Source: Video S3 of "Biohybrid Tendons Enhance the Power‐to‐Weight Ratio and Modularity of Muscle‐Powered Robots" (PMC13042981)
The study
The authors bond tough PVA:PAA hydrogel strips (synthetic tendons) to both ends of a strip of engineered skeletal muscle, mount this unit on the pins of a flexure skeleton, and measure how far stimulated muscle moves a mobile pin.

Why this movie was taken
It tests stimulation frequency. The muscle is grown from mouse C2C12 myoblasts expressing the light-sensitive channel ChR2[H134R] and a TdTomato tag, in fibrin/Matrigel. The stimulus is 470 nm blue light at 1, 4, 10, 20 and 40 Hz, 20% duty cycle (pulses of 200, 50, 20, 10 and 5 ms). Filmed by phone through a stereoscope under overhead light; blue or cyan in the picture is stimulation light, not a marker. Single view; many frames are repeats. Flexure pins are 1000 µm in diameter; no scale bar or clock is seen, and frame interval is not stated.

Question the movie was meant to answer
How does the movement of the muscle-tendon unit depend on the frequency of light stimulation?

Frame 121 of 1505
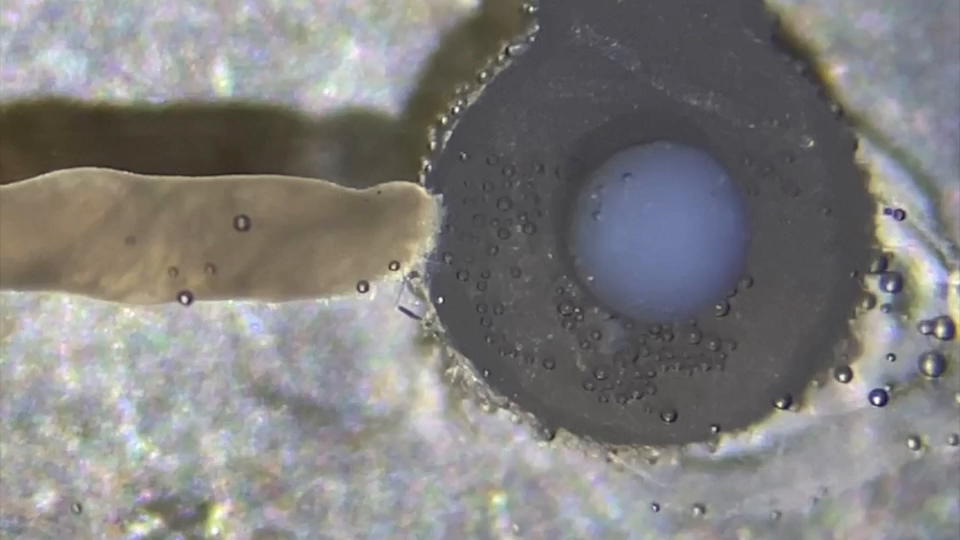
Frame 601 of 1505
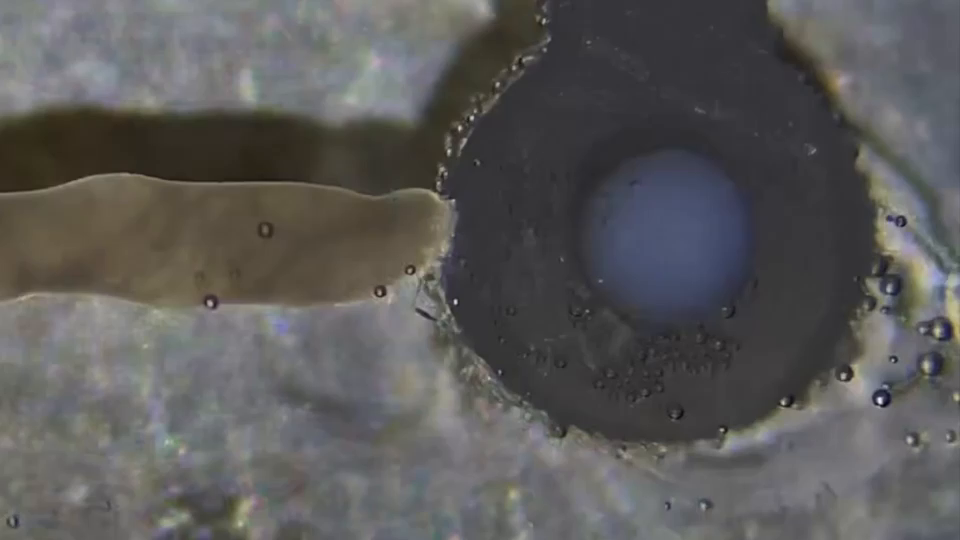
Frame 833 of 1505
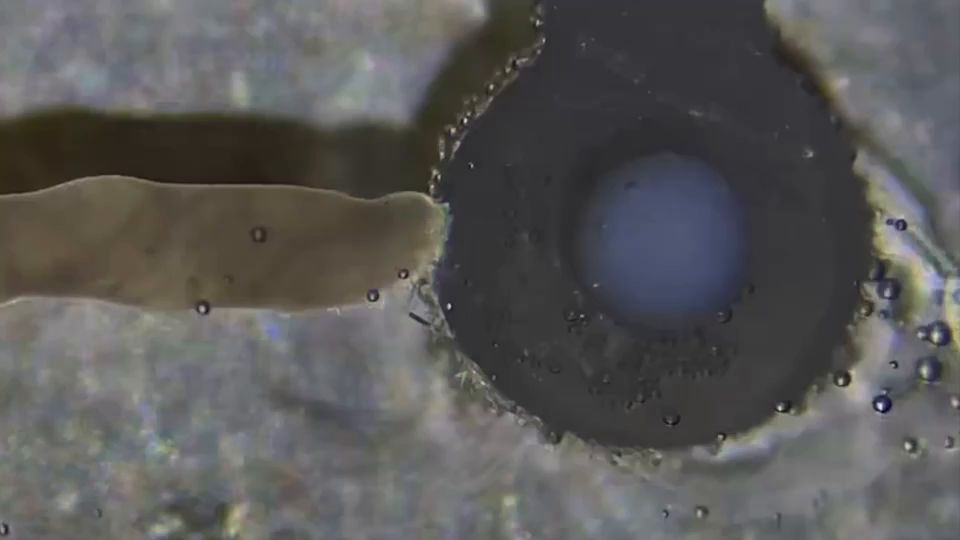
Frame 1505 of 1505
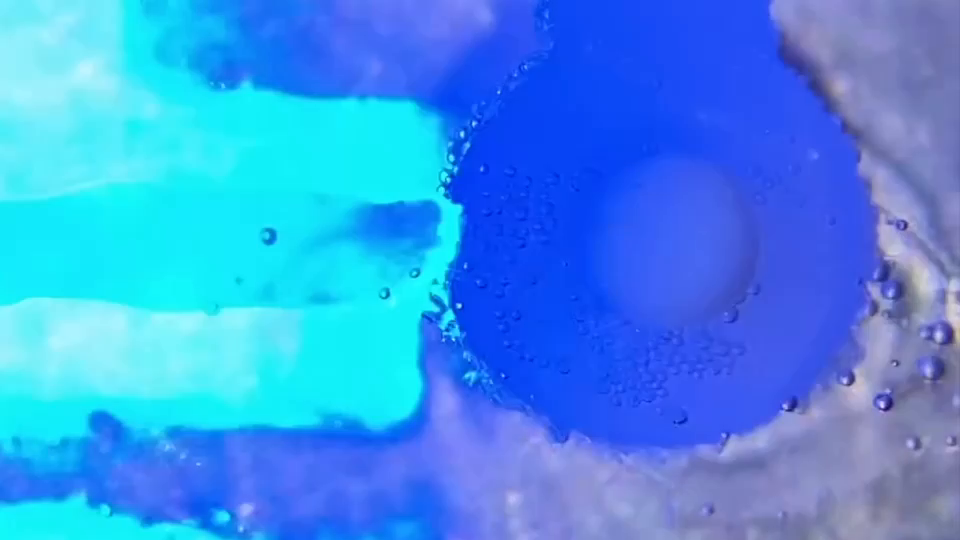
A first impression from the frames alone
Pull falls above 10 Hz instead of reaching a tetanic plateau. Measurements in the notes put pin displacement near 20-25 µm held at 10 Hz, about 13 falling to 8-9 µm at 20 Hz, and about 10 settling to 5-6 µm at 40 Hz, with the floor still. Twitch summation alone should hold or raise force, so some step between light and crossbridges is failing: membrane repolarisation, calcium refilling, recruitment by shorter pulses, or fatigue. Duty cycle is fixed, so mean light dose is equal at all rates and only its timing differs. Order and pulse length both change with frequency, so the cause is open.

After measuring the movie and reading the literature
Light-driven muscle pulls less at faster flashing
In the one lab-grown muscle filmed above four flashes a second, the pull seen at 20 and 40 flashes a second was about a half and a quarter to a third of that at 10; the paper already plots a similar drop for five samples, and the cause is untested.

The fall in pull is real in the one unit filmed above 4 Hz. Tracked against its own pre-light baseline, it pulls about 28 µm per 1 Hz twitch, moves between 12 and 29 µm at 4 Hz, and sits at 23-24 µm at 10 Hz. At 20 Hz it goes from 13 to 10 µm, and at 40 Hz from 8 to 6 after one sample at 11. None of 44 steady samples at 20 Hz reaches the weakest at 10 Hz, and none of 45 at 40 Hz reaches the weakest at 20 Hz.

Several measurements limit this. The decoded frames are ten per second, so 10, 20 and 40 Hz are each seen at a single phase; the steady pull at 10 Hz is stroboscopic. Correcting for a small floor shift raises the 20 and 40 Hz values to 11-14 and 8-10 µm without changing the order. The pin rim alone gives 13-16 µm at 40 Hz and would not separate it from 20 Hz; it is biased in blue frames at 4 Hz but not at 1 Hz. The slow sag occurs mildly at 10 Hz as well. The authors' trace is smaller at 4 and 10 Hz than these measurements.

The fall is already in print. Figure S5B shows medians of roughly 70, 32 and 18% at 10, 20 and 40 Hz for five units. The 10 versus 40 Hz difference is marked significant; 10 versus 20 Hz is not marked. The text checks Hz a tetanic contraction with sustained force. The movie agrees that the pin stays displaced, but by only about a fifth to a third of a twitch.

The cause is untested. Pulse length, dark gap and apparent run order all change together. Because the deficit appears within 0.1-0.2 s of light-on, weaker activation by shorter pulses is favoured over fatigue building within a run, with failed repolarisation through ChR2[H134R] possibly adding at 40 Hz. Both are known in native muscle. Against this, native soleus was best at 5 ms and 30 Hz, and another study saw nerve-like tetanus at 5-50 Hz, so weak light or expression would have to be assumed. Carry-over fatigue stays open: no return to 1 Hz is shown, and published fatigue is measured only at 15 and 30 minutes.

No other movie has a run labelled above 4 Hz; in S2, pull is kept from 1 to 4 Hz. This is a true but already plotted result, of a kind expected for ChR2-driven muscle.

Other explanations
1. Fatigue or incomplete recovery: about 20%. For: ascending order in movie and trace; sag at 20 and 40 Hz, and a little at 10 Hz. Against: deficit at onset; S5A shows about 5 s bursts with about 5 s rests; the paper's fatigue is measured at 15-30 min, so fatigue within a minute was not measured. No return to 1 Hz. Not excluded.

2. Single-phase sampling or tracking error as main cause: about 10%. For: points 1-3 of the details. Against: the order survives floor correction, and the authors' medians in five units fall the same way.

3. Mechanical filtering by tendon and flexure: under 5%. Removes ripple, not mean pull.

4. The paper's reading, tetanus with sustained force at 40 Hz: not refuted. The pin stays displaced, but at about a fifth to a third of the 1 Hz peak (up to about half by pin rim), so a full-strength tetanus is not shown.

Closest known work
PMC4475236 (opened), nearest: ChR2(H134R) mouse soleus. Same: force depends on pulse length and rate, and drops at high rates as repolarisation fails. Differs: best at 5 ms/30 Hz, decline above 40 Hz. Left as new: only a possible earlier downturn, between 10 and 20 Hz, in engineered C2C12 muscle at fixed duty, and the source paper already plots it.

PMC4633712 (opened): soleus force graded by pulse length and rate; differs by nerve-like tetanus at 5-50 Hz and no sag.

PMC13247415 (opened): 2D C2C12 ChR2; threshold rises as pulses shorten; 1-10 Hz only.

PMC4650824 (opening only): C2C12 with another channelrhodopsin.

PMC13042981 (opened): the source paper.

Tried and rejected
A first tracking script returned nothing and was replaced. Within-run camera drift: floor slopes are within error of zero. Resting-length change between runs: offsets are linear across the field, a scale change of about 3%. Ripple at 10-40 Hz: not measurable at one phase. Sag as a feature of 20-40 Hz only: rejected, 10 Hz relaxes too. Pin rim at 40 Hz: dropped, with its value reported. S2 'left' control patch lost track and was ignored. Searches for a C2C12 force-frequency curve found no closer case.

